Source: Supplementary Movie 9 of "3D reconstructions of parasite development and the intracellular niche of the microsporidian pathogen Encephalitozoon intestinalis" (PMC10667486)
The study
The authors use volume electron microscopy and light microscopy to follow E. intestinalis, a fungus-related parasite that replicates inside a vacuole in the host cell, and to examine how the parasite and host organelles are arranged during infection.

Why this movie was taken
It is one of the live recordings of infected Vero cells (monkey cell line), chosen because an infected cell divides. Spores were added at MOI 30 and imaging began about 6 h after infection. Single panel: DIC (grey) overlaid with DsRed targeted to the mitochondrial matrix (red, host mitochondria). The parasites carry no fluorescent label and are followed by DIC only; they are hard to identify early on. Spinning-disc confocal, 60x objective. Printed clock, apparently h:min, runs 00:00 to 23:00 over 139 frames (about 10 min apart). Whether 00:00 is exactly 6 h after infection is not stated. No scale bar is given.

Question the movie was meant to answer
When an infected host cell divides, where do the parasites end up, and what does the mitochondrial network look like in each daughter cell over time?

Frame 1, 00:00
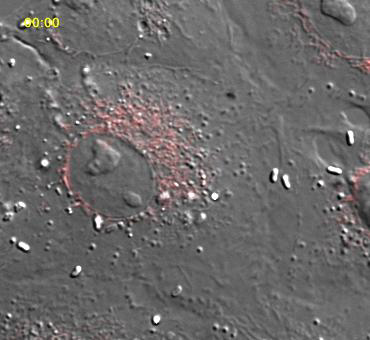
The central Vero cell is in interphase, about 6 h or more after spores were added: its nuclear envelope is intact, two nucleoli stand out, and the cell is spread flat, with no sign of mitotic rounding. DsRed in the matrix shows its mitochondria packed beside one flank of the nucleus, with only a thin rim around the other side, a common perinuclear arrangement along microtubules.

From other work, an *Encephalitozoon* spore fires a polar tube that delivers its sporoplasm into a host cell, where the parasite multiplies inside a vacuole and matures into new spores. Its reduced mitosomes are not thought to make ATP, so it imports host nucleotides, which makes the position of host mitochondria relevant. The bright, refractile rods scattered across the field are probably inoculum spores on or between cells; a dimmer one below the central cell may have discharged. The small cytoplasmic granules are likely lipid droplets and endolysosomes, and I cannot identify a parasite vacuole with confidence, as expected for unlabelled early stages.

Division would test this arrangement. The host must dismantle its nucleus, disperse its mitochondria and cleave its cytoplasm, so a vacuole could go to one daughter or be shared, and each daughter must rebuild its mitochondrial network.

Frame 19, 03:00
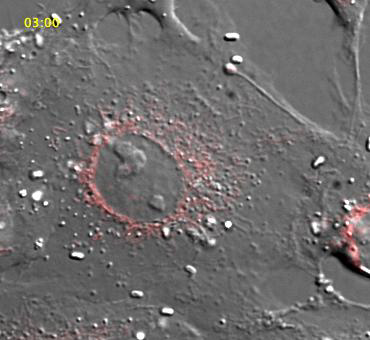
The central Vero cell is still in interphase but is redistributing its mitochondria, from one packed flank to a more even collar around the nucleus. From about 01:30 the dense DsRed mass loosens, while the thin rim on the opposite side thickens into a band of short filaments. The two nucleoli keep their positions, so the nucleus did not simply rotate beneath a fixed network. Motors moving mitochondria on microtubules could do this within hours. It may reflect a shifting microtubule array before division, but ordinary interphase remodelling or a slight focal change could contribute. The intact envelope and persistent nucleoli give no sign of mitotic entry.

Neighbours are pulling apart: from about 02:00 a cell-free gap opens, spanned by thin retraction processes, and one neighbour contracts with its mitochondria crowded near its nucleus. That could be retraction or early rounding.

Many refractile spores change position between time points, suggesting that they lie loosely on cell surfaces. A few stay near the nucleus and may be internalised. I still cannot identify a parasite vacuole.

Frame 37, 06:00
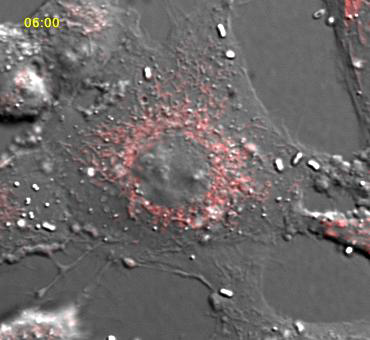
The central Vero cell may be entering mitosis: after keeping a sharp envelope and two nucleoli through 05:30, its nucleus looks smaller at 06:00, with a blurred margin and fading nucleoli. Late prophase would do this as chromatin condenses and nucleoli disassemble, but a focal shift could mimic it, and the cell has not yet rounded up.

Before that, the nucleus turned: the smaller nucleolus swung roughly a quarter-turn around the larger one, mostly by 04:00. In other cultured cells, dynein pulling along microtubules drives such rotation. Meanwhile, the DsRed-labelled mitochondria filled in the thin side of the collar and spread outward as short filaments, probably along radial microtubules, making either daughter more likely to inherit a share.

Neighbours kept losing adhesion. One gathered into a smooth, thick mass by 03:30 to 03:50, blebbed at 04:00, then flattened from 04:20 and showed a nucleus again by about 05:00, beside a second thick, blebbing body. That recovery fits mitosis better than death, although I cannot prove that the two bodies are sisters. Another neighbour withdrew between 05:30 and 06:00, leaving retraction fibres; division or stress could explain it. I still cannot identify a parasite vacuole.

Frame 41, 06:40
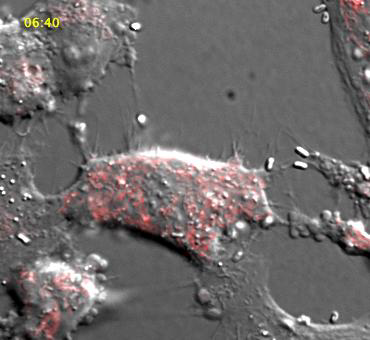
The central Vero cell has entered mitosis, so the nuclear change at 06:00 was not just a focal shift. By 06:10 its nucleoli are gone and the nucleus has a coarse, streaky texture, consistent with condensing chromatin. The nuclear boundary holds through 06:20 but is indistinct at 06:30, so the envelope probably broke down around then.

Rounding follows quickly. The cell's broad upper margin starts withdrawing by 06:30, and by 06:40 the cell is a thick, elongated body tethered by retraction fibres. In other cells, CDK1-driven adhesion loss, cortical actomyosin tension and osmotic pressure do this. DsRed-labelled mitochondria lose their perinuclear collar and scatter through both halves, leaving a sparser centre where the chromosomes and spindle probably lie. That distribution favours inheritance by both daughters, though no cleavage furrow is visible yet.

A blebbing neighbour throws out large lobes containing mitochondria by 06:20, then gathers into a compact mass; division or death remains unresolved. Any parasite vacuole is still unidentifiable among the crowded granules.

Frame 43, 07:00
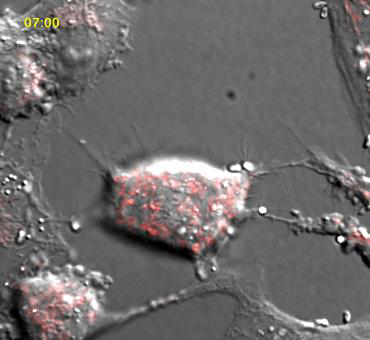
The central Vero cell is completing mitotic rounding and is probably in prometaphase or metaphase. Most of the shortening comes by 06:50, as its long flank pulls away from the neighbour; by 07:00 the change is slower, leaving a compact, thick body with steep edges. Retraction fibres still tether it, which in other cells preserve adhesive memory that can orient the spindle and guide respreading.

DsRed-labelled mitochondria are now short pieces and clumps throughout the cytoplasm. In other mammalian cells, CDK1 promotes Drp1-driven fission, which helps portion mitochondria between daughters, but crowding in a thicker cell could also make them look fragmented. The mitochondria-poor centre is less distinct by 07:00, and I cannot make out a metaphase plate or furrow.

The blebbing neighbour spreads its mitochondria more evenly and keeps its matrix signal, weakening, but not excluding, the case for death. Two refractile spores sit at the central cell's edge, probably outside; no parasite vacuole is identifiable.

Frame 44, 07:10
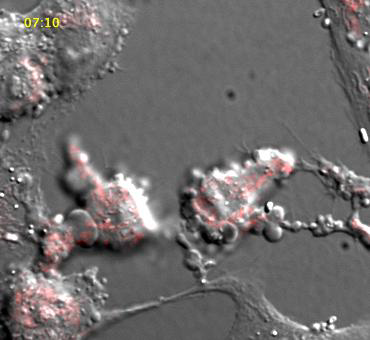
The central Vero cell has divided. Within ten minutes, anaphase and most of cytokinesis passed between frames, so it was probably already in late metaphase at 07:00, roughly 30 min after its envelope likely broke down. Two similar-sized daughters now lie well apart, with only faint, out-of-focus material between them, perhaps the intercellular bridge; I cannot tell whether abscission has occurred.

Large smooth blebs swell from their outer sides, and small ones stud the edges facing the gap. In other dividing cells, RhoA-driven actomyosin contraction raises pressure, and blebs at the poles vent it. The daughters are also respreading: one sends a mitochondria-filled arm along the path of an earlier retraction fibre, and the other pulls out along its old tethers.

Both inherit DsRed-labelled mitochondria. In the daughter farther from the blebbing neighbour, they form streaks around a sparser centre, possibly the re-forming nucleus. I cannot assign a parasite vacuole to either daughter.

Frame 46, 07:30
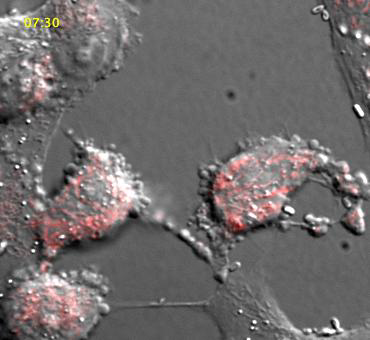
Both daughters are leaving mitosis and respreading, and a nucleus is probably re-forming in at least one. By 07:20 the large smooth blebs are mostly gone, leaving clusters of small ones, as expected when cortical contractility falls after cytokinesis and the membrane reattaches to actin. The daughter farther from the blebbing neighbour flattens faster, with a thin margin by 07:30. Its sister stays thicker toward the gap but broadens along its old tether, absorbing the mitochondria-filled pieces there.

In that thicker daughter, DsRed-labelled mitochondria now ring a rounded clear area, probably the new nucleus. In the flatter one they change from short pieces to longer streaks. Falling CDK1 activity, renewed fusion and regrowing microtubules could explain this, although flattening also makes filaments easier to see.

A beaded strand leaves the thicker daughter's gap-facing side but runs toward the lower neighbour's attachment, so it may be a retraction fibre rather than the intercellular bridge; abscission remains unresolved. Rod-like spores lie at or over the flatter daughter's edge, but no parasite vacuole is identifiable.

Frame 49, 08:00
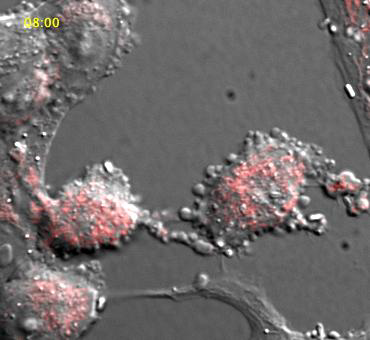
Respreading has stalled: both daughters are blebbing again, and the thicker one has drawn back into a compact dome. It loses its tether to the blebbing neighbour by 07:40 and instead extends a mitochondria-filled arm along the adjoining cell. The flatter daughter regains a fringe of rounded blebs. Actomyosin tension probably still exceeds adhesion; stress from infection or imaging is possible, but blebbing alone does not show death.

In the flatter daughter, DsRed-labelled mitochondria change from streaks to a ring around a rounded clear area by 07:50, so it too probably has a new nucleus. By 08:00 short pieces cover both nuclear regions, perhaps because the cells thickened or focus shifted.

The beaded strand leaves the lower neighbour by 07:50 and now reaches the flatter daughter, weakening my retraction-fibre reading. A second, straighter strand with mitochondrial signal also spans the gap. Either could be the intercellular bridge, so abscission may be incomplete. The blebbing neighbour is smoothing, which favours survival. Spores sit at cell edges, but no parasite vacuole is identifiable.

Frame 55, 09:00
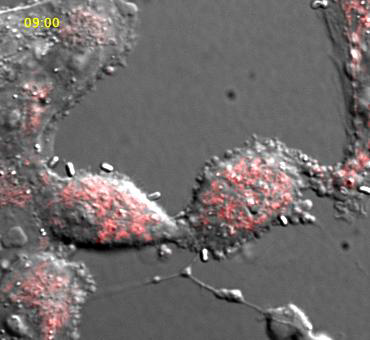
The daughters are reattaching and drawing back together, so the earlier stall was temporary. The thicker one loses most of its blebs by 08:40, stretches into a smooth spindle and sends a tapered tip to its sister, meeting it by about 08:50. Contractility has probably fallen while adhesion and protrusion recover. The flatter daughter keeps its fringe of small blebs. On her outer side, the elongated neighbour reaches her: its mitochondria-bearing process, joined to her only by a thin thread around 08:00 to 08:20, broadens and abuts her by 09:00.

Her nucleus is clearer now: from 08:20 to 08:40, DsRed-labelled mitochondria surround a smooth oval, before pieces obscure it again. In the thicker daughter, mitochondria shift toward the sister, leaving a clear zone on the far side, perhaps its nucleus.

The beaded strand shortens away by about 08:20, while straight threads persist until contact hides them, so abscission remains unresolved. Nearby, the lower neighbour's sheet collapses into a beaded thread by 08:20, probably by retraction. Spores line the thicker daughter's outer edge, but I cannot identify a parasite vacuole in either daughter.

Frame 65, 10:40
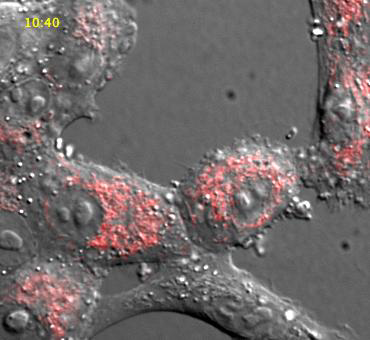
Both daughters are settling into interphase, each with a clear nucleus and prominent nucleoli about two to three hours after division. rRNA transcription restarting as G1 begins would rebuild nucleoli, although flattening also makes them easier to see. The formerly thicker daughter spreads into a broad, thin cell. Its nucleus, clear by 09:50, confirms the suspected clear zone, and the two nucleoli exchange sides by 10:40, suggesting nuclear rotation. Its sister remains thicker and fringed with blebs.

The two mitochondrial networks now differ. The flatter cell packs DsRed-labelled mitochondria on the sister-facing side of its nucleus, probably around the centrosome; its sister changes from a similar one-sided mass to a ring by 10:40. A mitochondria-poor patch within the flatter cell's mass could be Golgi, centrosomal region or a parasite vacuole; I cannot tell which.

The retracted lower neighbour, lacking visible DsRed, rapidly respreads along its thread by 09:20, then broadens to meet both daughters. Its collapse was therefore reversible, perhaps mitotic rounding partly outside the field.

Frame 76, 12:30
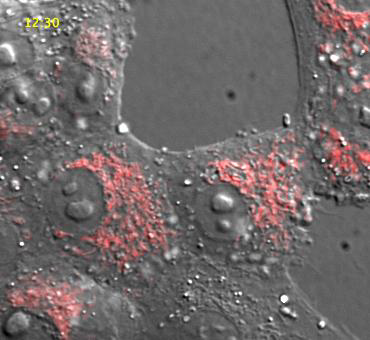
The second daughter has caught up with its sister: it flattens, loses most of its blebs along the large gap and joins her in a nearly continuous sheet. The steep border between them fades by 11:40, and their free margins merge into a smooth concave arc, consistent with recovered adhesion and actin tension along the edge. The lower neighbour spreads too, closing the hole beneath the first daughter.

As the second daughter flattens, its DsRed-labelled mitochondrial ring opens by 11:20 and becomes a cap on the side away from its sister by 11:40. Its sister keeps her mitochondria on the shared side, where they fan out. Each network is thus polarised, but they are not mirror images; each cell's own microtubule centre probably sets the position.

The first daughter's mitochondria-poor patch fades by 12:30, weakening the vacuole reading. Separately, a small round vacuole sits against her nucleus from 11:40 to 12:00 and is no longer seen by 12:30, as a short-lived endosome would be. In the second, a granular cluster beside the nucleus and mitochondrial cap persists from about 11:50; it could be lysosomes or an early parasite vacuole, but I cannot tell which.

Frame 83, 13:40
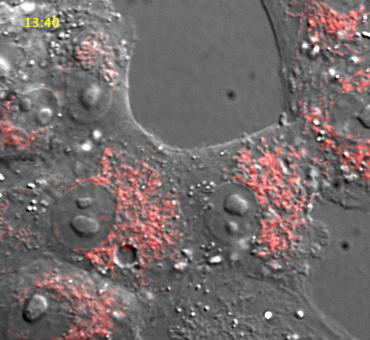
The first daughter abruptly gains a large, smooth-walled vacuole beside her nucleus: it is absent at 13:20, full-sized at 13:30 and still there, little changed, at 13:40. Its DIC shading is opposite to that of the nucleoli, suggesting watery contents, and DsRed-labelled mitochondria lie closely around it. Rapid endosome or macropinosome fusion, or osmotic swelling of an endolysosome, could do this within ten minutes. A parasite vacuole is possible, but one enlarged by replication should grow over hours, and I see no parasites inside.

Otherwise both daughters hold their polarity. The first keeps her network of short filaments on the shared side, while the second draws back the mitochondrial arm over her nucleus, leaving a compact band away from her sister. A fine border between them around 12:40 to 13:20 supports two distinct cells beneath the continuous free margin. The second also pushes a thin ruffled fringe into the smaller gap by 13:40. The pale granular material beside her nucleus shows no clear growth, so its identity stays open.

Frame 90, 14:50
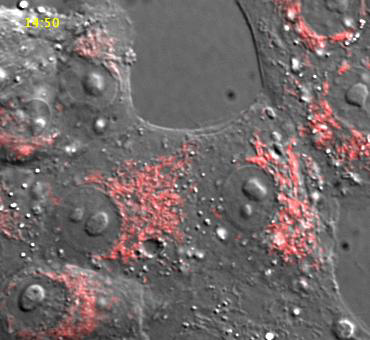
The second daughter now gains a clear vacuole too: a small hollow appears among her mitochondria near the large gap around 13:50 to 14:00 and persists to 14:50, switching between round and elongated. Her DsRed-labelled filaments part into two arms around it, while the rest of the network narrows beside the nucleus and gathers into a dense clump. Her sister's vacuole also changes outline and shifts, without sustained growth. A swollen endosome or macropinosome could look like this. So could an early parasite vacuole: in the related *E. hellem*, meronts have no visible outline and vacuoles first show in DIC about 20 h after infection [PMC9692852], close to this time if 00:00 is about 6 h. The hollow's identity is open.

The first daughter's nucleus probably rotates after 14:30, as the smaller nucleolus moves from above the larger one to beside it. Her mitochondria extend a tapered arm toward the large gap, probably along microtubules.

The surrounding cells keep spreading, narrowing both gaps; the second daughter's ruffled fringe flattens into a smoother margin. The pale material beside her nucleus breaks into separate granules, making it less likely to be a single growing parasite vacuole.

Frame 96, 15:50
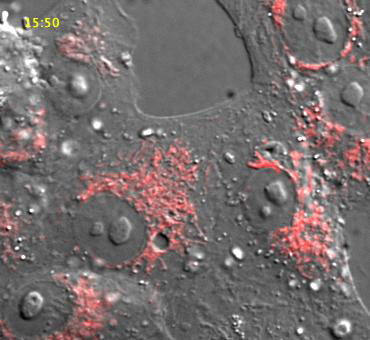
The daughters are advancing together into both gaps while their mitochondrial networks diverge further. Both nuclei drift the same way, toward the smaller gap, and the free margins follow. The nucleoli largely keep their orientation, so this is translocation rather than further rotation.

The first daughter's DsRed-labelled network broadens from a tapered wedge into a fan. Fine filaments splay toward her sister and line more of her nucleus by 15:50, probably along microtubules. The second keeps hers away from her sister, drawing the upper arms into thick cords against the nucleus by 15:40 while a lower clump stays dense. Bundling or fusion could explain this.

The first daughter's vacuole rounds up without growing. The second's widens into an irregular lens, and from 15:30 to 15:50 a rounded body lies at its nuclear side, with the cords pressed close. This favours a parasite vacuole holding one or a few parasites, though an endosome with a trapped body is still possible.

A thick neighbour beside the large gap becomes coarsely granular from 15:40; I cannot find its nucleus before or after, so rounding, death and defocus remain possible. The cell next to it keeps two nucleoli, although its nuclear outline blurs.

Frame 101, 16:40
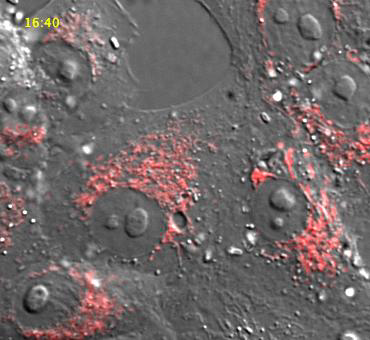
The second daughter's hollow is filling: beside the single rounded body seen in it around 16:00, several rounded profiles are visible by 16:20 to 16:40. This makes a parasite vacuole more likely than an endosome, though endolysosomes with contents could look the same. Her mitochondria meanwhile break into separate groups around it. The upper DsRed-labelled cord separates from the main mass by 16:00 and shortens into a bright clump by 16:20. Contraction, fission or loss of microtubule support could explain this.

Her sister instead spreads her mitochondria. The filaments broaden into a loose cap along the nucleus facing the large gap, with small pieces strewn ahead, while those below the nucleus thin out. Outward, kinesin-driven transport could do this. Her vacuole, still bordered by filaments, narrows into an oval without growing, and it shows no bodies inside.

Spreading continues: the smaller gap is no longer visible by 16:40, and the large one narrows. The cell beside the granular neighbour shows a sharp nucleus with two nucleoli from 16:10, so its earlier blur was focal; the granular neighbour's own state stays open.

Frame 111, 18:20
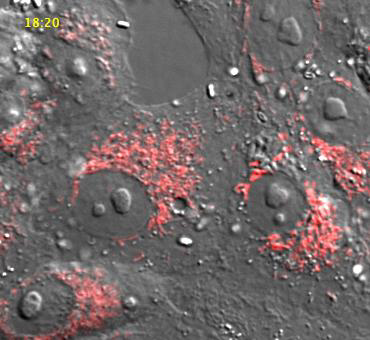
The second daughter now probably carries a growing parasite vacuole. The hollow that held a few rounded profiles beside her nucleus becomes, by 17:00 to 17:50, a packed cluster of elongated bodies. They stay together through 18:20, roughly 24 h or more after infection if 00:00 is about 6 h, a plausible time for multiplying *E. intestinalis*. The filling took about three hours, from an almost empty lens to a cluster, which fits replication; better focus may add to it. I cannot tell whether she inherited the parasite or was infected after division.

A second site may be infected too: from about 16:50 to 17:40 two or three elongated bodies lie side by side on her nuclear flank, within the mitochondrial network.

Her DsRed-labelled mitochondria reshape around the cluster. The bright clump stretches along the nucleus by 17:10, forms a thin cord between nucleus and cluster by 17:50 to 18:00, then breaks up by 18:20. Squeezing by the vacuole, tethering to it or microtubule transport could explain this.

The first daughter keeps her mitochondrial cap. Her vacuole shrinks slightly without visible parasites, so a swollen endolysosome still fits there; the visible infection looks unequal between the sisters.

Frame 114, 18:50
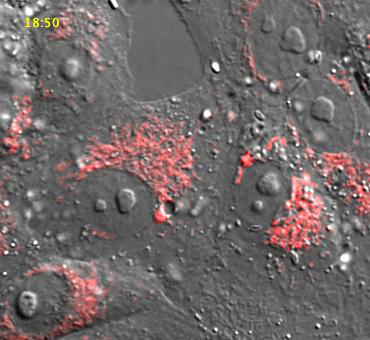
The second daughter is splitting her mitochondria further into two populations on either side of the probable parasite cluster and nucleus. By 18:30 the DsRed-labelled fragments between cluster and nucleus gather at the nuclear shoulder, and by 18:50 they form a compact, star-shaped clump with a short tail. The main network still reaches beneath the nucleus at 18:40, then withdraws that arm into a dense mass by 18:50. Microtubule transport or fusion could drive this, although overlap can make separate mitochondria look joined.

The cluster stays beside the nucleus without clear growth. Bright rods appear side by side within the main network by 18:40 to 18:50, and isolated, sharply outlined ovals lie near the nucleus and below the network. They could be parasites, but empty or internalised inoculum spores fit too, so single bodies identify infection less securely than the packed cluster does.

The first daughter's vacuole keeps its size. Her nearby mitochondria contract into a tight clump against it, possibly through local tethering or crowding, while the cap persists.

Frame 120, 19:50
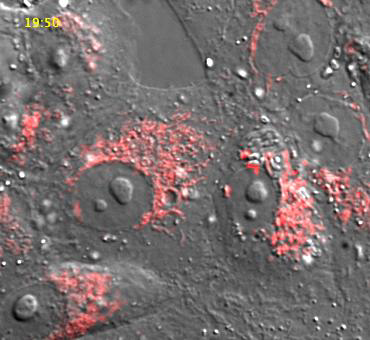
The probable parasite vacuole in the second daughter becomes much more convincing: by 19:20 the loose cluster resolves into closely packed, roughly aligned elongated bodies, and by 19:50 they fill a broad, dome-shaped compartment above her nucleus. This supports replicating *E. intestinalis*, although better focus probably exaggerates an hour's growth. Brighter ovals between dome and nucleus, and the bright rods still embedded in her network, could be maturing parasites, since a thickening spore wall raises DIC contrast; in *E. hellem*, mature spores appear from about 24 h [PMC9692852]. Internalised inoculum spores would look just as bright.

Her mitochondrial split was temporary. From 19:00 to 19:20 a thin DsRed-labelled cord runs over the nucleus and visually links the main network to the shoulder clump. It thins and breaks by 19:50, leaving fragments at the dome's base and one on the nuclear flank. Microtubule transport, fission or squeezing by the vacuole could do this.

The first daughter's clump instead loosens by 19:40 into filaments curving beneath her nucleus and vacuole, which still shows no parasites.

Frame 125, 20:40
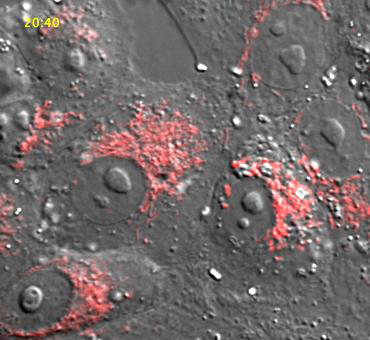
The second daughter is rebuilding the mitochondrial bridge that broke by 19:50. From 20:00 her DsRed-labelled fragments extend along the nuclear shoulder, and by 20:20 to 20:40 they form a nearly continuous band around the bright ovals at the dome's base. The main network meanwhile shortens below the nucleus and thickens beside it, so transport toward the parasites may supply the band. In *E. cuniculi*, host mitochondria bind the vacuole membrane directly, and their clustering survives loss of microtubules [PMC4233961]; such tethering could hold the band and favour nucleotide uptake, but crowding against the nucleus could produce the same contact.

The probable parasite dome persists without clear growth. Its elongated bodies look aligned at 20:00 and more granular at 20:40, a difference that focus alone could cause. The ovals at its base and the rods in the network hold their places for 50 min, which favours intracellular parasites or spores over loose surface spores.

The first daughter's vacuole shrinks to roughly half its original width but remains, as a flattened dark hollow among her mitochondria at 20:40. It still shows no parasites, so an endolysosome fits, without proof. Her mitochondria withdraw from beneath the nucleus into a compact fan, leaving few threads behind.

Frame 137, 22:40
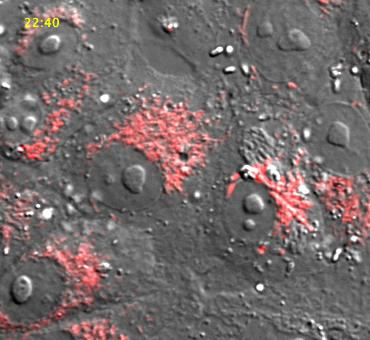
The second daughter probably holds parasites on both sides of her mitochondrial network. Besides the dome, a second group of elongated bodies emerges below the network by 21:00 and lies in a parallel stack by 22:00. It could be a separate vacuole or a lobe of the same one, previously hidden by mitochondria or focus. The ovals I noted there at 18:50 therefore look more like parasites than stray spores. The dome's bodies sharpen and pack into a rounder outline without clear enlargement, while the bright ovals stay at its base and the bright rods stay within the network.

Her DsRed-labelled network stays wedged between the groups, then changes by 22:40 from a dense mass to thick streaks fanning from the nuclear shoulder. Elongation or bundling along microtubules, or squeezing by the parasites, could do this.

The first daughter draws her mitochondria into a compact cap as her nucleus turns, mostly by 22:00, and shifts toward her sister. Her small vacuole is clear at 21:00, drops out of view around 21:30, and a hollow of similar size lies among her mitochondria again from 22:10 to 22:40; it may be the same one moving through focus. It shows no clear parasites. Visible infection remains unequal between the sisters.

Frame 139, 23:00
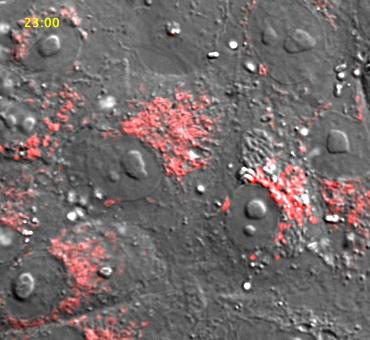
The movie ends with the second daughter still holding probable *E. intestinalis* on both sides of her mitochondrial network. The dome keeps its packed elongated bodies without clear growth, and the lower group persists beside the nucleus. Her sister shows no such group, but at 23:00 the hollow among her mitochondria opens into a lens with a bright body at one end, much as the second daughter's hollow looked around 15:30 to 15:50. It could be a lagging parasite vacuole, an endosome with contents or an overlying spore; a single frame cannot decide. The inequality could reflect unequal inheritance, later infection or slower growth.

The second daughter's DsRed-labelled mitochondria lose their straight streaks by 22:50 and become shorter, looped and beaded pieces by 23:00. Her shoulder arm also detaches by 22:50, leaving a fragment along the nuclear flank. Fission or lost microtubule tension could explain this, so the fanning at 22:40 was short-lived. Infection by other *Encephalitozoon* species fragments host mitochondria through DRP1 [PMC9321008]; that could contribute here. The network still touches both groups, compatible with nucleotide supply or simple crowding.

The first daughter's nucleus turns slightly, her smaller nucleolus swinging below the larger, while her cap withdraws its tail.

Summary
The movie follows a Vero cell that divides after spore exposure and gives rise to one daughter with probable *E. intestinalis*. The mother starts in interphase, her mitochondria packed on one flank of the nucleus; they spread around it by 03:00 to 06:00. The envelope probably breaks down near 06:30 and the cell rounds. Mitochondria scatter as short pieces, and two daughters appear between 07:00 and 07:10, both with mitochondria. They bleb, respread and rebuild nuclei and nucleoli by 10:40, then join neighbours and close the gaps by 23:00. By 12:30 both networks are polarised, the first facing her sister and the second facing away, probably set by each cell's microtubules.

In the second daughter a small hollow appears at 13:50, holds a rounded body by 15:30 and fills into a cluster of elongated bodies by 17:00 to 17:50. It is a packed dome by 19:50, and a second group shows by 22:00. Her mitochondria split, bridge and fragment repeatedly between these groups. The parasite needs host nucleotides, so this contact may help it, but crowding alone could produce it.

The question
The movie answers it partly. Parasite fate at division is not shown: no vacuole is identifiable through mitosis (06:40 to 07:10), and the first candidate appears about seven hours later. That is no surprise, since in *E. hellem* meronts have no visible outline and vacuoles show in DIC only from about 20 h [PMC9692852]. Visible infection is then unequal, with probable parasites only in the second daughter (17:00 to 23:00). She could have inherited them or been infected afterwards. Her sister could hold some out of focus or be lagging.

The mitochondrial answer is clearer. Both daughters inherit mitochondria (07:10) and have polarised networks by 12:30. After that, the second's DsRed-positive area falls by about a third by 23:00 and its brightest pieces become about 50% brighter, leaving thick, short pieces wedged between parasite groups. The first's area falls by only about 5 to 15%, its brightest pieces gain about 30%, and it ends as one compact cap of fine filaments. Related *Encephalitozoon* species fragment host mitochondria through DRP1 [PMC9321008], so infection could cause the difference, but one pair cannot show it, and crowding would also raise brightness.

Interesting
First, the second daughter's parasites appear on both sides of her mitochondria, with brighter ovals at the dome's base and bright rods inside the network. These could be separate vacuoles or one lobed vacuole with asynchronous maturation, or some could be internalised inoculum spores. I am moderately sure of two groups, less of maturing spores. Labelled parasites, a spore-wall dye and volume electron microscopy of the same cell would test this.

Second, both sisters gained clear vacuoles within about half an hour (13:30 to 14:00), with different fates. The second's filled with bodies. The first's appeared full-sized within ten minutes and shrank to about half its width, empty; a hollow there at 23:00 shows a bright body at one end. I think the second's was the parasite vacuole, and I am unsure of the first's; dextran, LAMP1 and parasite markers would separate these.

Third, several neighbours retracted between about 02:00 and 08:20. At least one rounded, blebbed, flattened and regained a nucleus (03:30 to 05:00), and another threw out large blebs and recovered (06:10 to 08:00), much as the central cell did. Clustered mitoses therefore seem likelier than death, though infection or imaging stress could contribute. Uninfected and low-light controls with a cell-cycle reporter would distinguish them.

